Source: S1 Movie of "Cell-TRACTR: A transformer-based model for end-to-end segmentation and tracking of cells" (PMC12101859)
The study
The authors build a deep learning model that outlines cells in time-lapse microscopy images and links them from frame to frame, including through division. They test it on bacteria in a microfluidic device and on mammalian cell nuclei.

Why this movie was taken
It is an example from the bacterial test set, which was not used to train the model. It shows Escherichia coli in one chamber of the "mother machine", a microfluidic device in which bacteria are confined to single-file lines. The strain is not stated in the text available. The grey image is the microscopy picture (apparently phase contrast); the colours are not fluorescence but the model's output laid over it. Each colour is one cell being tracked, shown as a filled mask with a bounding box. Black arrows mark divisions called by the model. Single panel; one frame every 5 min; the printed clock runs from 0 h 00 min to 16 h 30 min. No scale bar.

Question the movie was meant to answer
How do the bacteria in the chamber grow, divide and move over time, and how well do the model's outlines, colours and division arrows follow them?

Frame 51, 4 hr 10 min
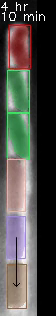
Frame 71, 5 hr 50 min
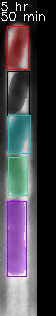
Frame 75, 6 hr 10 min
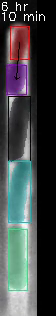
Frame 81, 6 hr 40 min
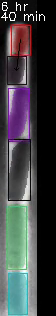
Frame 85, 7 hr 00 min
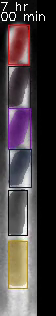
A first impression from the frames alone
The mother's septum seems biased: she keeps the longer half, while other cells split evenly. Seen (approximate readings of the boxes on the contact sheets): in all seven contact-sheet frames where an arrow marks the mother's own division (2:20, 4:40, 5:10, 6:10, 6:40, 10:45, 14:35), her retained half is as long as or longer than her new daughter. The ratio runs from about equal to about 1.2, averaging near 1.1. About ten divisions of other cells measured the same way scatter on both sides of 1 and average close to 1. The notes recorded only one such uneven split (7:20). Established: E. coli normally places its septum close to mid-cell through Min and nucleoid occlusion. Inference: old-pole material, polar aggregates that shift the nucleoid, or contact with the end wall could displace the septum outward. The trench end may also add a dark margin to her mask, which would be an artefact. A fixed margin would predict a steady excess, but the excess varies from almost none to about a fifth.

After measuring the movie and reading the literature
Mother cell's apparent extra length is probably edge-drawing
In this movie the bacterium at the dead end of the channel is outlined about 9% longer than its newborn sister (longer in 23 of 27 divisions), but when both are measured between bright rims the excess disappears (11 of 27), so an off-centre division is not shown.

What cannot be tested comes first: these movies have no membrane or nucleoid marker, and S1 has no raw column, so the true pole and septum are not directly measurable.

The reader noticed that the cell at the dead end seems to keep the longer half at division. For the drawn outlines this is correct. Across all 27 of her divisions the mother's box is on average 9% longer than her new sister's, strictly longer in 23. In 52 divisions of other cells the upper sister is longer in only 14, with the same spread.

The step from outline to septum position is not supported. In phase contrast, a cell is a dark body inside a bright rim and its edge is a convention. Between neighbours the outlines stop short of the gap centre; at the closed end the mother's outline extends about 1.7 px beyond the rim peak. The septal margins cancel between sisters, leaving about 2.7 px of unequal margin against a 2.8 px excess. Measured from rim peak to gap centre, sisters are equal: ratio about 1.00, mother longer in 11 of 27. A cruder version gave 1.02 and 18 of 27, p=0.14.

S3 shows another chamber with raw images and human-standard masks. There the ground-truth mother is longer in 9 of 11 divisions, yet rim to rim she is longer in 1 of 11. An inner-edge ruler gives 0 of 11 and an outer-edge ruler 11 of 11. The sign is set by where the closed-end edge is drawn.

Some results go the other way or do not decide. Margins to the inner edge of the dark core in S1 looked similar at her two ends (3.3 and 2.7 px). Following 26 pairs to the next mother division gave differences of 2.0 to 3.6 px (SE 1.2), which does not separate a fixed margin from a proportional difference. Birth and late differences correlate, so real division-to-division variation exists. A real shift of a few percent therefore remains possible.

The reader's argument that a varying excess excludes a fixed margin fails, because control scatter is equal. There is no rise over 16.5 h, unlike the published effect: a 2025 mBio study of 487 lineages reports mothers growing longer than daughters with age and aggregates (PMC12802146). Edge choice altering length by 5-10% is also published (PMC11026091). The source paper reports no sister lengths in the text, Figs 1, 3, 4 or supplements examined.

Verdict, for one cell in S1 and one chamber in S3: a reproducible outline asymmetry, most likely edge placement at the dead end.

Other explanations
1) Genuine small outward septum shift from old-pole ageing or aggregates (about 12%). For: published effect of the same sign; ambiguity of rulers leaves room. Against: rim-to-rim excess in 11/27 only; the published asymmetry grows with age, here rho 0.08, p=0.69 over 27 divisions, though 27 divisions of one cell is weak; no marker to test it. 2) Part margin, part genuine shift of a few percent (about 13%): the rim-to-rim difference has SE 0.4 px, so roughly +/-2.5% remains open even if that ruler is right; late-pair test cannot exclude it. 3) End-wall contact moving the septum: no test available separates it from 1. 4) Tilt making box heights misleading: expected to add scatter; most newborn sisters are fairly upright and tilted control pairs show no such excess. 5) Box not matching mask: seen in frame 159; not evident in the 27 division frames.

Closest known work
Nearest: PMC12802146 (opened; mBio 2025), 487 mother-machine lineages with DnaK-msfGFP: mothers become longer than daughters at birth, increasingly with age and aggregate size, attributed to off-centre division. Same direction and mechanism as the reader's inference; differs by having an aggregate marker and an age trend. Nothing biological is left as new here; what remains is a caution about outlines at the closed end of this dataset. PMC11026091 (opened; napari-MM3): edge choice changes length by 5-10%, networks inherit training-mask bias, old-pole size and growth differences occur in one fluorescence dataset but are not universal; passages read do not single out the closed end. PMC9710168 (opened; SyMBac): size bias from human annotation and thresholding. PMC6792439 (opened): old-pole ageing by doubling time, brightfield. PMC11578582 (opened): ribosome asymmetry between sisters.

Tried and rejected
Unseeded automatic box finding was unreliable; replaced by arrow-seeded readings with local refinement. Dark-core lengths after removing the overlay had SDs of 7-21 px; rejected as lengths, although the a check margins (3.3 vs 2.7 px) went against the margin explanation and are reported. The first S3 mask extraction mislabelled outer borders and gave 6/11, ratio 1.05, p=0.36; replaced by a check (9/11, 1.09). S3 predicted masks gave 1.14, 9/10, with one mis-tracked frame excluded. Late-pair growth test underpowered. The earlier statement that margins at both of the mother's ends add up was wrong, because septal margins cancel between sisters; the corrected sum is closed-end plus outer margin.

